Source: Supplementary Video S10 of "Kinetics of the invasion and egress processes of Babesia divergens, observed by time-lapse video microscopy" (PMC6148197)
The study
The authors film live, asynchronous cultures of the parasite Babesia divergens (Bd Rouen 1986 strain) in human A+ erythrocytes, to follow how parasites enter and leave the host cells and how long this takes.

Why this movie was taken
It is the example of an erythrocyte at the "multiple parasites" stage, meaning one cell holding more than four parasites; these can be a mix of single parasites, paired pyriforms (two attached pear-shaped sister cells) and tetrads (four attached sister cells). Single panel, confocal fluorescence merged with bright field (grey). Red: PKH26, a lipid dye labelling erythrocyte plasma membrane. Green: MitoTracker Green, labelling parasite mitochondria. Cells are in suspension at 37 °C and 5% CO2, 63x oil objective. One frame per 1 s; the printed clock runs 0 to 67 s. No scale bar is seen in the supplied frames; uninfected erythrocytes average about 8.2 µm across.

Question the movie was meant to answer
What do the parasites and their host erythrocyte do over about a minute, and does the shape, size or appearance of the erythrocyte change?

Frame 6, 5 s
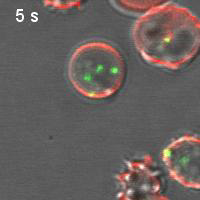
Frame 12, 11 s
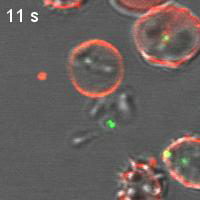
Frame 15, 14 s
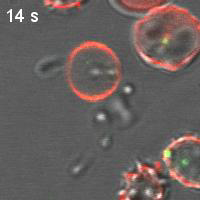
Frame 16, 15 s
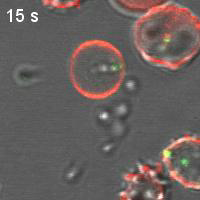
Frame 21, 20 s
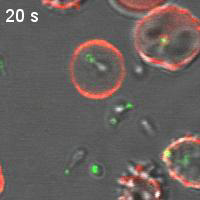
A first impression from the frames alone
A parasite drags the whole ghost as it crosses, and the ghost recoils on release. Seen: a body bulges and straddles the rim at 12-13 s. At 14 s the ghost is displaced about half a micrometre toward the departing body while neighbours stay put. At 15 s the ghost is back and the parasite is well clear. Inference: the hole grips the parasite tightly, and the ghost sits on an elastic tether, probably adhesion to glass. This happens seconds after the probable haemoglobin loss, when little pressure should remain, so it is a candidate natural gauge of parasite traction during egress.

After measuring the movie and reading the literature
Emptied red cell jumps as one parasite leaves
In one filmed exit, an emptied red blood cell jumped about 0.6 micrometre along the path of a departing Babesia parasite and was back one second later, which may mean the parasite's rear was still attached, although no connection was seen.

The mechanism lacks its key tests, so that comes first. No strand between parasite and ghost can be distinguished at 14 s, no later frame offers an unattached swimmer as active near the rim, and the full jump-and-return sequence appears in 0 of 5 other movies opened.

What is seen is one event in one cell. After the infected red cell has collapsed to a round ghost, several parasites are outside its lower-right edge and one leaves by the upper left. At 14 s the ghost is 4.3 px, about 0.6 um, from the mean of its neighbouring positions; the fit error is about 0.3 px, and no excursion outside 11-15 s exceeds 0.66 px. At 15 s it is back within half a pixel. Neighbouring cells stay put, and the outline moves almost rigidly. The ghost already rocks by 1-2 px at 11-13 s, so the record is not one clean pull.

The jump points about 32 degrees below left and the parasite heads about 22-28 degrees below left. That fits a parasite whose rear was still attached, and I hold this at about 50%. At the maximum the body is already outside, so a hole gripping its waist is not what is seen. The return implies some restoring force; adhesion to glass is a guess, as cells are described as in suspension in uncoated wells.

Two rivals remain open. A push or kick could explain it: parasites press near the lower-right rim, and the pair inside shifts in the same frames, although similar shifts later do not move the ghost. Fluid drag could also contribute: bodies lie near the rim in 51 of 51 later frames without moving the ghost more than 0.71 px, but near-rim activity then never reaches the 14 s level.

Other movies are mixed. In S9 a trapped merozoite tows the ghost about 12 px, without spring-back seen. In S13 and S8 the ghost first moves away from the emerging parasite. S6 and S7 are confounded by touching cells. Ghost displacement is therefore not shown to be a traction gauge.

The paper does not report the jump, but says merozoites drag and displace erythrocytes, and Fig. 4d shows the S9 ghost drawn to a point. Figs 3, 5 and 6 add nothing on this cell. The nearest known result is membrane pulling by departing B. bovis merozoites; B. divergens is known to need motility to escape. What is left as new is one measured jump and return.

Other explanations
1) Reaction or push by parasites, about 25%. For: several parasites sit at the lower-right rim at 13-15 s, one close to it, on the side from which a push would send the ghost left; the pair inside shifts by 7.0 px at 14 s and 8.1 px at 15 s, the same frames as the jump; S13 and S8 ghosts first move away from emerging parasites. Against: after 17 s pair movements of 8.1 and 6.9 px come with ghost steps of only 0.24 and 0.65 px, correlation 0.10. 2) Fluid drag without attachment, about 20%. For: the body is already outside, and later frames never match the near-rim activity at 14 s. Against: with bodies near the rim in 51 of 51 later frames the largest ghost step is 0.71 px and there is no correlation with near-rim change (-0.07). 3) Drift, scan distortion or fit noise, under 3%: neighbours still, rows move together, fit error small. 4) A body passing wholly above or below the ghost, under 5%: it is inside at 11-12 s and outside at 14 s; but it is dark and defocused, so its exit point may be off the imaged plane, and rim gaps cannot locate it because left and right sectors are dim in most frames.

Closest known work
Nearest: PMC3323635 (opened, passages read), B. bovis: merozoites that detach without invading pull the red-cell membrane (its Video S4). Same: a departing merozoite pulling red-cell membrane. Differs: species and an uninvaded cell, not an emptied host. Left as new: one measured whole-ghost jump and return during egress. PMC12872469 (opened, passages read), B. divergens: with cytochalasin D parasites permeabilise but do not escape, so motility is needed to leave. Same: motility-driven exit from a permeabilised cell. Differs: no ghost displacement in the passages read. PMC6148197 (source, opened): see above. PMC11449297 (not opened, abstract opening only): optical tweezers on P. falciparum merozoite-erythrocyte attachment; different species and step.

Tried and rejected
Drift, scan distortion, duplicate frames, fit noise: rejected. Strand between body and rim at 14 s: none distinguishable. Fluid-drag control: later frames show no effect but never match the activity at 14 s, so it does not exclude fluid drag. Pair inside as driver: no relation after 17 s, but its large shift coincides with the jump, so not excluded. Rim gap as exit hole: unusable. S9 beyond frame index 35 and S8 beyond index 13: segmentation or fits unreliable, discarded. Force: not estimated.

